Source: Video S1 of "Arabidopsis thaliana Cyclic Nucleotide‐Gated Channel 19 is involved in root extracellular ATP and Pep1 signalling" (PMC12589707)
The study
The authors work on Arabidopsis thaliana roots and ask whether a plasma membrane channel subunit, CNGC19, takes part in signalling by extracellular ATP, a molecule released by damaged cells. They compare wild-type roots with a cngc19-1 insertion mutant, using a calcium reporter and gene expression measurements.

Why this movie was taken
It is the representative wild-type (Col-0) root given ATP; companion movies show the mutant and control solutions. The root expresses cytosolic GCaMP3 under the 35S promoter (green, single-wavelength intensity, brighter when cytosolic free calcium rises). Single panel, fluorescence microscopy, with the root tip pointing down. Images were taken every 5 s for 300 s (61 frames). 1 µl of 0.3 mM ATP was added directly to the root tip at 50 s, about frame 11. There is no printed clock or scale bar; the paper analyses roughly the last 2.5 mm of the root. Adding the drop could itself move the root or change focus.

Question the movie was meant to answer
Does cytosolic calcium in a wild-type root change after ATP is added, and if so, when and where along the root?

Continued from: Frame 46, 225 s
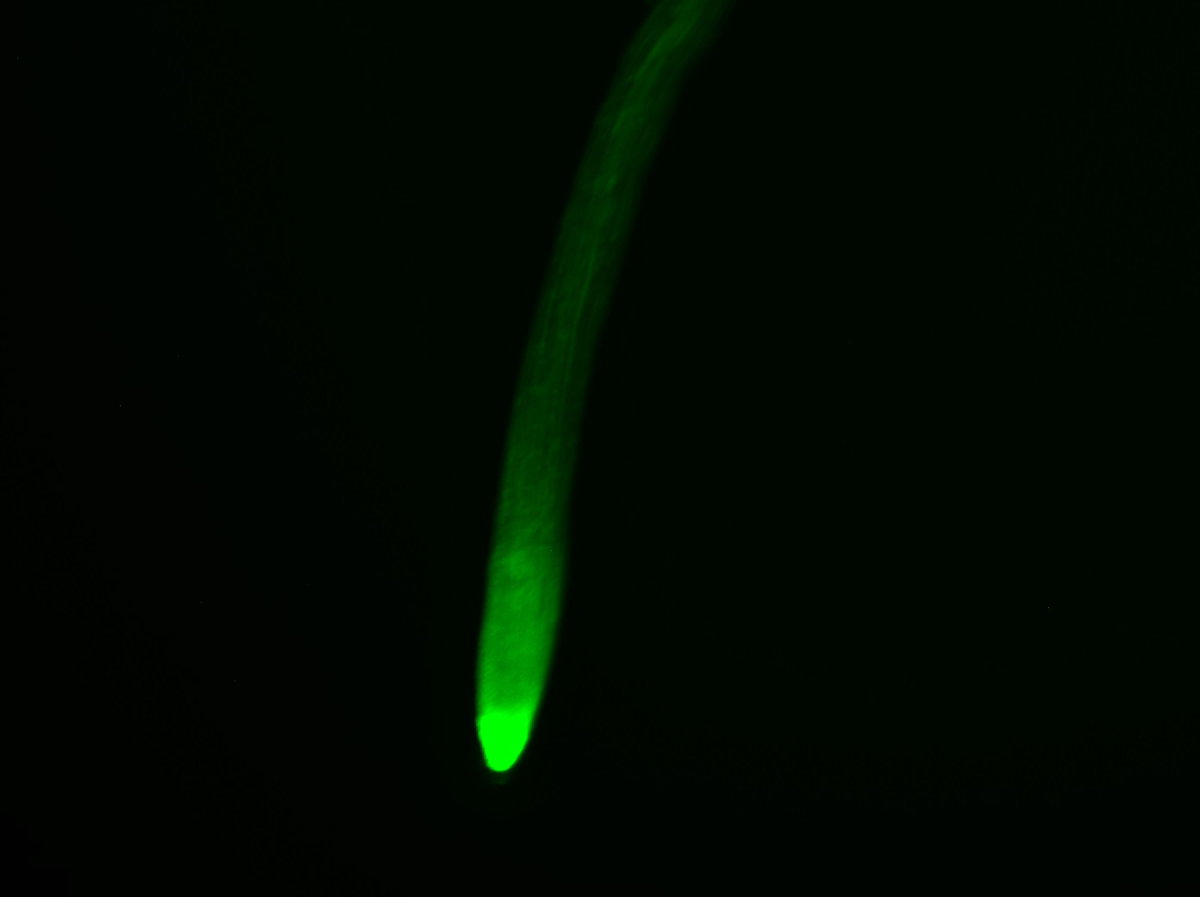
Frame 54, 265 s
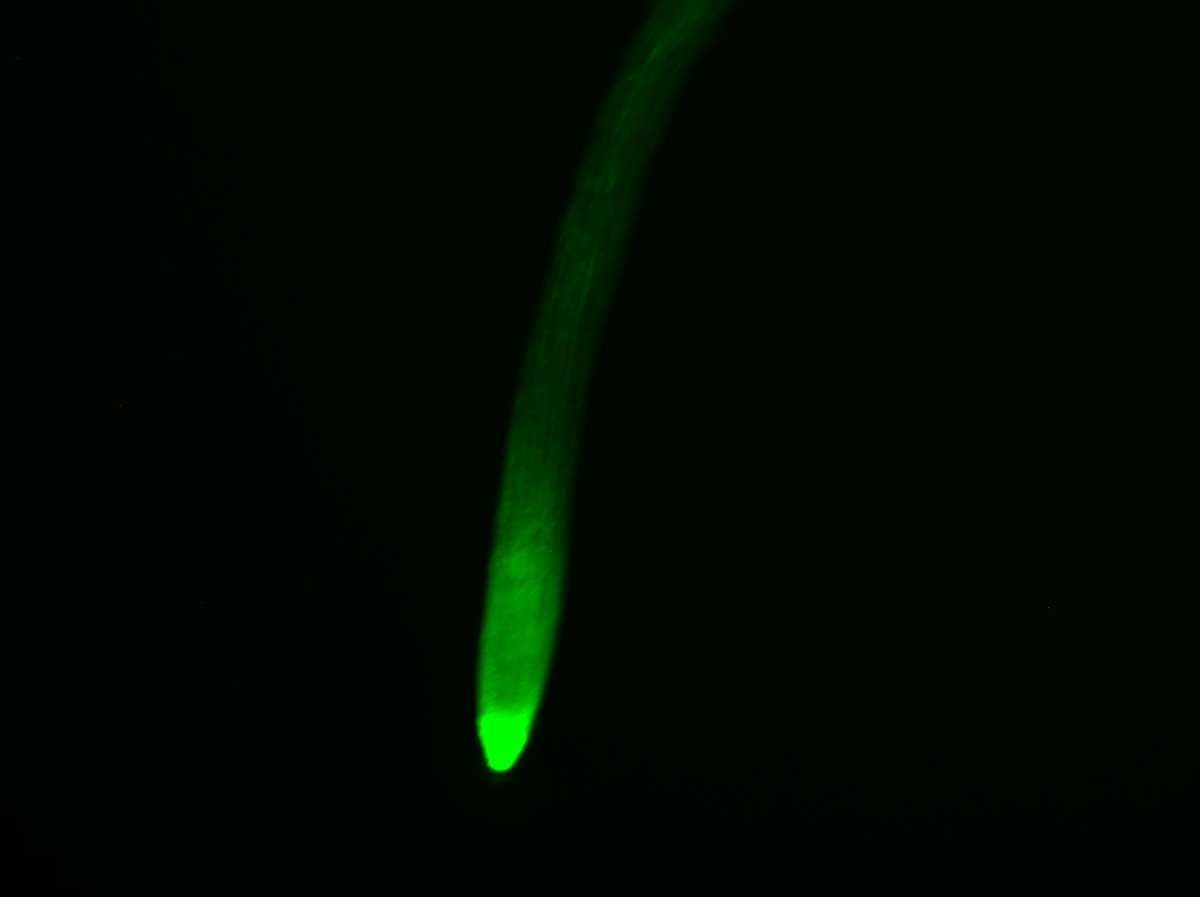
The root is settling, but not all in one direction: older cells and the lower meristem still lose a little GCaMP3 signal over these 40 s, while the upper meristem and its border with the elongation zone slowly brighten by roughly a tenth. There is no new wave, 215 s after the addition.

The slow gain could be calcium creeping up again as entry slightly exceeds removal. An optical cause is at least as likely: this part of the root dimmed abruptly when the drop arrived, and as the liquid soaks into the agar that loss should reverse. In the companion root given only control solution, the tip dimmed with the drop and regained its brightness over the following minutes.

The inner meristem just behind the cap dims slightly more than its flanks, so a faint dark pocket is still visible. Those core cells may be finishing their recovery late, although less light from overlying cells could look the same. The cap's saturated margin barely moves, so recovery there has slowed or is hidden. A gain in one region beside a loss in the next argues against bleaching as the only cause of the late fading.

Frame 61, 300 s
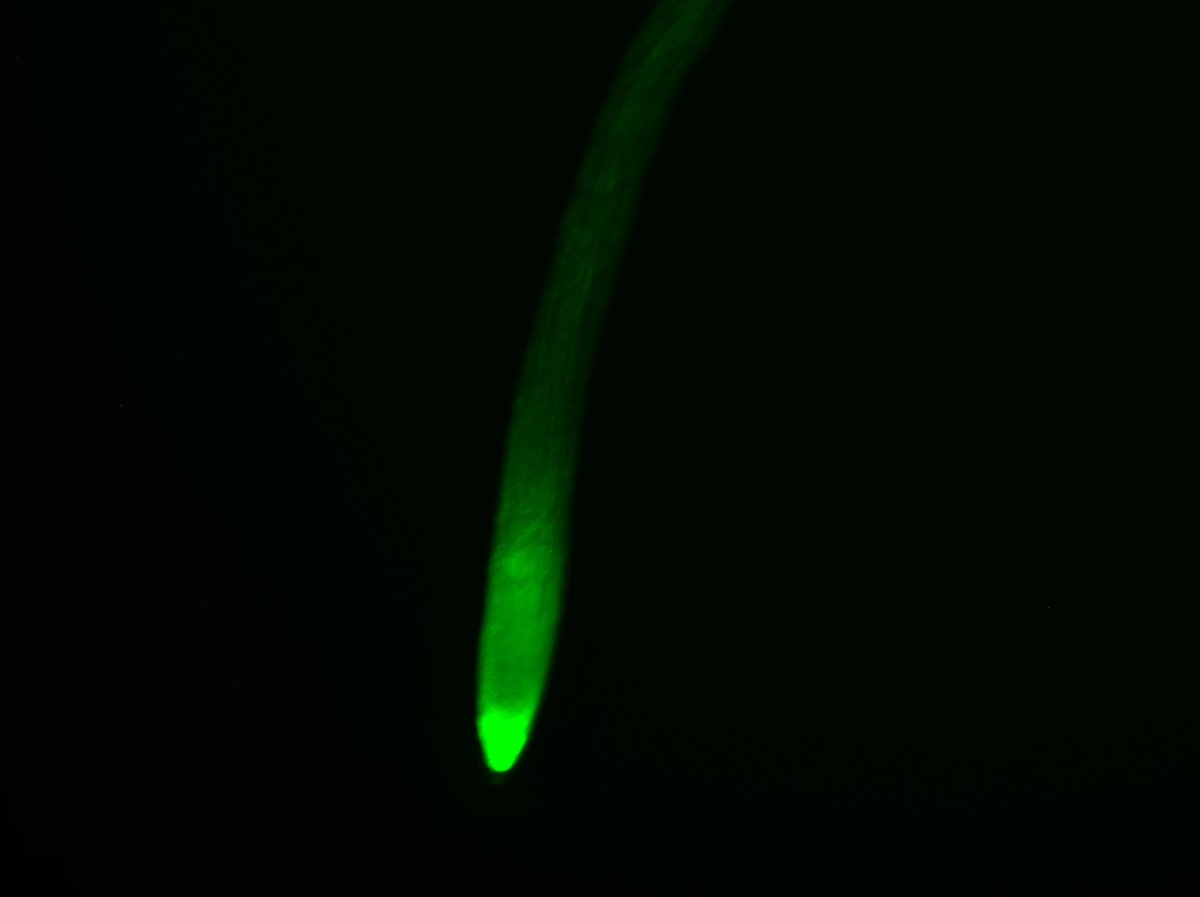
The root is close to a steady state by the end of the recording, 250 s after the addition. Over these last 35 s GCaMP3 barely changes in the lower meristem and cap margin, drifts up slightly in the upper meristem, and dims slightly in the older cells. The meristem is still nearly twice, and the older cells about one and a half times, as bright as at rest, so calcium removal and entry may be balancing above the original level.

This wild-type root responds in three parts: a brief rise in older and elongating cells within 5-10 s, a stronger rise at the tip from about 15 s, seen first in the outer layers, and a second rise in the older cells from about 35 s, strongest in the central strand and moving shootward. Recovery at the tip starts shootward and moves toward the cap, whose saturation hides its peak and end point.

The companion wild-type root given 0.6 mM NaCl also raises calcium early in its older cells, so that part is not specific to ATP. Its meristem brightens only weakly and about a minute later, which supports ATP signalling as the cause of the fast, strong tip rise. The role of CNGC19 needs the mutant comparison over many roots.

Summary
Root cells keep cytosolic calcium low with pumps and exchangers, and a stimulus that opens channels lets it flood in. ATP outside the cell is known to trigger this through receptors such as P2K1. Here the root rests with steady GCaMP3 through 40 s and does not respond at 50 s. Older cells probably raise calcium at 55 s, and elongating cells follow at 60 s with a sharp tipward limit. From 65 s a much stronger rise fills the outer meristem and cap, reaching inner tissue by 70-75 s and the extreme cap tip by 85 s, while older cells fade to a low at 75-80 s. Recovery of the upper meristem and early elongation zone starts at about 80-85 s and moves tipward, fast until about 105 s and then slowly. Meanwhile older cells rise a second time from about 85 s, mainly in the central strand; this crest peaks at about 105 s some 1.5-1.8 mm behind the tip and at about 150 s farther shootward. The early elongation zone has a smaller rebound at about 125 s. By 300 s older cells are still about 1.5 times and the meristem nearly twice as bright as at 0 s. The cap, bright but below saturation at rest, is still mostly saturated.

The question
Largely answered for this root. Cytosolic calcium very probably rises after the addition, in three parts: a brief response in older and elongating cells within 5-10 s, a stronger, longer tip response from about 15 s, and a second, shootward-moving rise in older cells from about 35 s. The companion wild-type roots help to assign them. With 0.6 mM NaCl, older cells also rise within 10-15 s and a slower front moves tipward, so the early part is not specific to ATP. The meristem there brightens only to about 1.6 times rest, at about 145 s, and the cap shows no comparable burst. With control medium no region rises and the tip dims with the drop. The fast, strong tip rise is therefore best explained by ATP. The NaCl root has only a small second hump in its older cells, so the large one here is probably also ATP-dependent. These are single roots, saturation hides the cap's peak, and a single-wavelength reporter gives no absolute calcium level. The single cngc19-1 root also responds fast and strongly at the tip, so the channel's contribution must be judged from many roots.

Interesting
1. Older cells respond twice. The second rise nearly equals the first in brightness, follows the tip response and moves shootward at roughly 10 µm/s along the central strand. Other work finds a later sub-apical ATP response that partly depends on the apex (PMC10286661). Confidence is high that it occurs, moderate that it is relayed. Test by confining ATP to the tip across an agar gap and imaging the stele.

2. The early response stops abruptly just above the meristem at 60 s, and the tip responds separately. Two triggers, touch or wetting and then ATP, fit the NaCl comparison; regional delays may add to it. Confidence is moderate. Test with gentle perfusion of dyed ATP or control solution, and with P2K1 mutants.

3. The meristem and cap remain brighter at 300 s than at 0 s, whereas the NaCl root returns to or below its starting level. This could mean sustained calcium entry at the tip. Confidence is fair for the difference, lower for its cause, because the drop shifts the tip slightly, dims it at first, and may restore brightness as it soaks away. Test with a ratiometric reporter, lower exposure, longer recording and ATP washout.

4. Outer layers respond before the core. Cells may relay the signal inward, or ATP may penetrate slowly. Confidence is low, because outer and inner light overlap. Test with light-sheet imaging and receptors restored only in the epidermis.

